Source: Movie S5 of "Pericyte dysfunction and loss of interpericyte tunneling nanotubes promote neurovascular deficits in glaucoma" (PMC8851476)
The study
The authors use two-photon imaging of the retina in living, anaesthetised mice, with or without raised eye pressure from magnetic microbeads, to study pericytes (cells wrapped around capillaries), the fine tubes joining pericytes on separate capillaries (interpericyte tunnelling nanotubes, IP-TNTs), and blood flow.

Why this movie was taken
It is an example of the live calcium recordings made in pericytes joined by an IP-TNT. The mouse is NG2-GCaMP6f: the calcium sensor GCaMP6f is expressed through the NG2 promoter (green, brighter when calcium rises). Red is lectin, which labels the pericytes and the IP-TNT. The opening red view labels the proximal pericyte, the IP-TNT (dots) and the distal pericyte process (dpp); the caption numbers the proximal pericyte 1 and the dpp 2. The last frame shows green only. Temporal resolution is 2.5 frames per second (0.4 s per imaging frame); the file may repeat frames. Scale bar 5 µm. Whether this eye was control or high-pressure is not stated.

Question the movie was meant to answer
Does the calcium signal change over time in the two labelled pericyte regions, and if so, where and when?

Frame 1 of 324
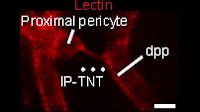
Two neighbouring retinal capillaries are joined here by a pericyte bridge. The proximal pericyte's soma bulges from one capillary and tapers into a thin process, the IP-TNT, which crosses roughly 5 µm of tissue to meet the distal pericyte process lying along the other capillary. Lectin, which binds sugars on the cell surface and basement membrane, outlines the soma, the tube and the edges of both vessels. It is weaker over the soma's interior, as expected if it coats the outside of the cell.

Pericytes are contractile. In other work, a rise in their cytosolic calcium, through voltage-gated channels or release from stores, engages actomyosin and narrows the capillary, whereas a fall lets it relax. Earlier studies of IP-TNTs describe calcium signals passing between linked pericytes, which could coordinate blood flow between separate capillaries. Raised eye pressure might disturb either the calcium handling or the tube itself, but this eye's condition is not stated.

GCaMP6f will test whether calcium changes in the soma and distal process, and in what order. For now the bridge looks continuous at this resolution, and both capillaries have an open-looking profile a few micrometres wide. Lectin shows structure only, so neither the pericytes' resting calcium nor blood flow can be read yet.

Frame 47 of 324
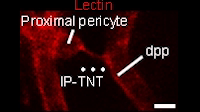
The pericyte pair shows no change here: the proximal soma, the IP-TNT, the distal process and both capillary edges keep the same outline and lectin pattern. Even the fine grain of the lectin signal repeats, so this is probably one image held on screen to introduce the anatomy. Little or no biological time may have passed, so the constancy cannot be taken as evidence that the tube is stable, that the pericytes are holding steady tone or that the capillaries keep a fixed diameter.

Calcium also remains unread, because lectin marks surface sugars and does not respond to calcium. A pericyte could be silent or firing transients and look the same in this view. The test of whether soma and distal process change together, in sequence or independently starts only when GCaMP6f is shown.

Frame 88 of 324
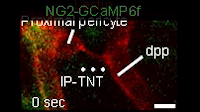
The first view of calcium shows the bridged pair near its resting state: GCaMP6f is dim in the proximal soma and barely above background in the IP-TNT and the distal process. GCaMP6f is faint at low calcium, so this fits quiet pericytes, though low sensor expression or a thin process giving few photons would look the same.

The strongest signal lies along the proximal capillary, beside the labelled soma and down the vessel wall. It probably comes from pericyte processes wrapping that vessel, perhaps of this cell or of a neighbour. More sensor there, or higher resting calcium, could each explain it. A diffuse patch between the capillaries, without a lectin outline, may be an out-of-focus NG2-expressing cell or background.

The overall brightening is not evidence of a calcium rise, because the GCaMP6f view is still being faded in over the lectin image. The 0 s clock cannot settle this: it advances in 2 s steps, while new calcium images already arrive every 0.4 s beneath it. A baseline for soma and distal process therefore has to wait until the fade is complete.

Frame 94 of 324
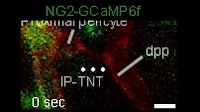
The bridged pericytes have not visibly fired, but small changes now appear in the calcium signal itself. GCaMP6f has finished fading in and only lectin is still dimming, so differences between these images come from the tissue or from noise, even though the coarse clock still reads 0 s.

The patch between the capillaries brightens by about a third and becomes a compact body, which favours an NG2-expressing cell over background. Calcium could be rising in it, or it could be moving into focus. The proximal capillary's signal barely changes, so a general gain in brightness does not explain this.

The proximal soma roughly doubles from a very low level, as a faint, grainy signal along its lower margin near the root of the IP-TNT. Thin cytoplasm around a dimmer interior would look like this, but so would a small focus shift or photon noise, and one image is too little to call a transient. The tube and distal process show only scattered specks, so low calcium and too little sensor volume remain indistinguishable there.

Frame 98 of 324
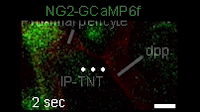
The bridged pericytes show no clear calcium transient in this step, which is one image, about 0.4 s, although the coarse clock jumps from 0 to 2 s. GCaMP6f spreads more broadly over the upper proximal capillary without becoming much stronger, while the signal lower along that vessel weakens and the separate cell between the vessels brightens by about 40%. Calcium entering one pericyte would not move these regions in opposite directions. A small focus or position shift, from breathing or pulse in the living eye, explains the pattern better, although a local rise in the separate cell cannot be excluded.

The two regions that matter stay dim. The proximal soma's grainy arc along its lower margin weakens and blurs, so my reading of it as thin cytoplasm now looks doubtful; noise or focus is more likely. The distal process and IP-TNT still show only isolated specks, giving no evidence of a signal crossing the tube.

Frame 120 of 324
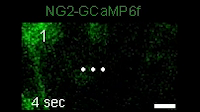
Both bridged regions are quiet, which makes this the cleanest baseline so far. With lectin gone, the proximal soma is a dim area beside the authors' new "1", only slightly above background, and the IP-TNT and distal process are no brighter than the surrounding tissue. None of them shows a lasting trend over the roughly 2 s of images, so low resting calcium is the simplest reading, although a thin process with little sensor would also look dark.

The bright signal on which the "1" partly falls lies along the proximal capillary, outside the soma that lectin outlined. It probably belongs to pericyte processes or another mural cell on that vessel, and it stays about equally strong throughout. The wall signal running down the vessel wavers a little between images, as photon noise or small focus shifts would cause.

The "1" may announce an event the authors measured, but no rise is visible by eye, and nothing crosses the bridge.

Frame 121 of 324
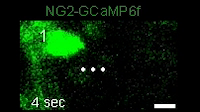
The proximal pericyte's soma lights up abruptly, most simply read as a large cytosolic calcium rise. Between consecutive images, about 0.4 s apart, GCaMP6f goes from near background to saturation across a compact body that bulges from the proximal capillary and tapers toward the IP-TNT, matching the soma outlined earlier by lectin.

The vessel-wall signal also rises, by about a third along the upper vessel and nearly twofold lower down, so some calcium may be rising in processes that wrap the capillary. The other NG2 cell gains only about a third, within its earlier fluctuations, and the distant tissue barely changes, which argues against a general gain change. The field does shift slightly, by a fraction of a micrometre, so eye movement bringing a bright soma into focus remains possible until later frames show whether the signal decays.

If it is calcium, entry through plasma-membrane channels, perhaps amplified by store release, could fill the soma this fast. Saturation hides its peak and any starting point within the cell. The IP-TNT beyond its root and the distal process remain close to background, so no signal has clearly crossed, and no capillary narrowing can be judged without lectin.

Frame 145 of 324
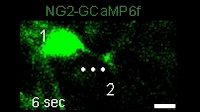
The distal pericyte process now lights up after the proximal soma, the order expected if a calcium signal crosses the IP-TNT. In the image after the soma's jump, about 0.4 s later, GCaMP6f is faintly raised where the tube meets the distal capillary. By about 0.8 s a compact patch there is clear and a thin line joins it to the soma. The patch is near its strongest from about 1.2 s, stays bright to the end of this interval, and sends a short extension along the capillary.

A gap of about 6 µm crossed in under a second could suit diffusion of calcium or IP3, perhaps boosted by local store release. Direct electrical spread would be much faster, although slow channel opening could add delay. The tube brightens together with the distal patch over these images, but no moving front is resolved, so direction rests on the order of the two ends.

The proximal pericyte's response probably reaches its wrapping processes too: signal along both edges of the capillary below the soma peaks about 0.4 s after the soma's jump, then fades, without a matching rise in the other NG2 cell. The soma stays saturated for 2 s, but its bright outline is already shrinking slightly. A focus shift that also brought the tube and processes into view remains possible.

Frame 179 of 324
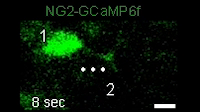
The proximal pericyte's calcium now begins to fall, after its soma has held GCaMP6f near saturation for about 4 s. The saturated area first shrinks slowly, then over the last 0.8 s falls in uneven steps, with one partial rebound, and turns grainy, first on the side away from the tube. That margin is probably just thinner or dimmer, so it need not be where clearance starts. Pumps returning calcium to stores or out of the cell would give such a decline, but slow drift out of focus could add to it. Clipping hides when the fall truly began.

The distal process fades sooner, nearly vanishing within about 0.8 s, then flickers and ends partly recovered. The IP-TNT weakens and recovers with it, while the soma and the other NG2 cell do not follow the same pattern. Calcium could be fluctuating in the connected tube and process, but two thin structures at a similar depth would also flicker together if they moved through focus, so this is not firm evidence of a second signal.

Signal along the proximal capillary wall keeps falling throughout, to below its level before the event.

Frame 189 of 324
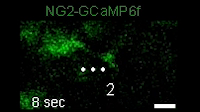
The proximal pericyte's high-calcium state ends abruptly. Its soma first holds, even regaining a solid, saturated margin toward the IP-TNT, then drops within one imaging step, about 0.4 s, to a dim, grainy outline still above its level before the event. If this is calcium, pumps and exchangers have overtaken entry and store release. GCaMP6f can dim this fast, and clipping could make a decline already under way look sudden. The soma has been raised for over 5 s, longer than the 2-3 s averages reported for spontaneous signals in mural-cell somata of anaesthetised mouse cortex (PMC8294852), although sensor, tissue and clipping differ.

The distal process does not follow: its compact patch is fainter while the soma is saturated, then brighter as the soma falls. That rules out a uniform loss of signal and would fit a longer-lasting distal response, although the gain is close to its earlier flicker. A patch at the lower end of the proximal capillary also brightens, while the other NG2 cell dims a little and distant tissue does not change, so a focus shift may contribute as well. The tube shows no clear front.

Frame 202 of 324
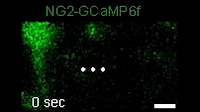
The pericyte pair returns toward low calcium in both regions. The distal process loses its compact GCaMP6f patch within about 0.4 s, while the proximal soma dims in two steps to a sparse, grainy trace by the end of the 10 s record. Pumps and exchangers clearing calcium could explain both declines, and a thin process with more membrane per volume would empty faster. The distal loss is abrupt enough, though, that focus or noise could contribute, so my suggestion of a longer-lasting distal response is weakened. Nothing visibly travels along the tube.

The strong signal along the proximal capillary is not a new calcium rise: the clock resets to 0 s and the "2" disappears, so the recording is probably replaying. The jump does show that this vessel-wall signal was strong at the start and weak by the end, when the soma still carried some signal. Falling calcium there is possible, but a shift in focal plane would also do this, so start and end may not be directly comparable.

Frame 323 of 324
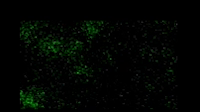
The pericyte pair ends with both regions close to resting signal: GCaMP6f leaves a sparse, grainy trace in the proximal soma and near the root of the IP-TNT, and only background specks at the distal process. Between, the recording plays again from 0 s with the same images in the same order: soma first, distal process after it, then both falling. This is the same single event, not a second transient, and the closing view is the last image of the 10 s record.

The replay shows the first 2 s clear of lectin: the separate NG2 cell and the capillary wall already fluctuate before the soma fires, so small focus or position shifts, or minor calcium changes, are part of the baseline. By the end, the upper vessel-wall signal is largely lost while the other NG2 cell persists, which argues against dimming alone; local calcium decline or focus could explain that.

Overall, the soma brightened first and the distal process followed within 0.4-0.8 s, fitting a signal passing through the IP-TNT. With one event, no visible front and shifting tissue, transfer remains an inference: a separate local signal in the distal process could fall in the same second by chance. Any effect on capillary diameter is also unshown.

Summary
Two retinal capillaries are linked by an IP-TNT running from the proximal pericyte's soma to the distal pericyte process. In other work, pericyte calcium drives contraction and IP-TNTs conduct calcium signals between pericytes, with opposite diameter changes in the two capillaries during light stimulation (PMC13250102). From 0 to 4 s both regions were dim in GCaMP6f. At about 4 s the proximal soma jumped to saturation within one 0.4 s step, most simply a large cytosolic calcium rise. The distal process was faintly raised 0.4 s later and clear by 0.8 s, with a thin line joining it to the soma. Signal along the proximal capillary also rose briefly. The soma stayed near saturation for about 4 s, declined in uneven steps around 8 s, then dropped abruptly at about 5.6 s after its rise. The distal patch and tube flickered together, and both ends neared baseline by about 10 s, probably as pumps and exchangers cleared calcium. The same recording then replayed. Tissue shifts may contribute to some changes, and neither vessel diameter nor blood flow could be read during the event.

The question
Yes: GCaMP6f signal changes in both regions, first in the proximal soma and then in the distal process. The soma is dim at frame 120 and saturated at 121 (4 s). The distal process is not clearly above background at 121, faint from 126, clear from 131 and bright at 145. Frame 179 (8 s) shows the soma declining with a weak distal patch; frames 189 and 202 show the falls, and 323 shows near-baseline signal in both. The movie answers where and when clearly, to within one 0.4 s image, but whether every change is calcium only partly, because the soma clips and focus may shift. It does not show that the tube carried the signal: there is one event and no visible front.

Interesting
The distal signal sits mainly where the IP-TNT meets the distal process, with only a short extension along it (frame 179). In other work this endfoot is rich in gap junctions and mitochondria (PMC13250102), so the patch could mark calcium arriving or being released at the contact, or simply where the process is in focus. Confidence is moderate. Line scans along the tube and process, with the tube cut by laser in some trials, would test it.

The proximal response seems to reach processes on its capillary: signal along both vessel edges below the soma rises with it, peaks about 0.4 s later and fades while the soma stays saturated, and the other NG2 cell does not follow. Calcium may clear faster from thin processes, or the plane may shift. Confidence is low to moderate. Sparse labelling of single pericytes with unsaturated imaging would separate these.

The upper vessel-wall signal, strongest just after the soma's jump, falls below its starting level by 8 s while the soma is bright. Calcium may fall there, or the plane may shift. Confidence is low. Fast volumetric imaging with a calcium-insensitive reference, while recording capillary diameter, would distinguish these and show whether the vessel responds.

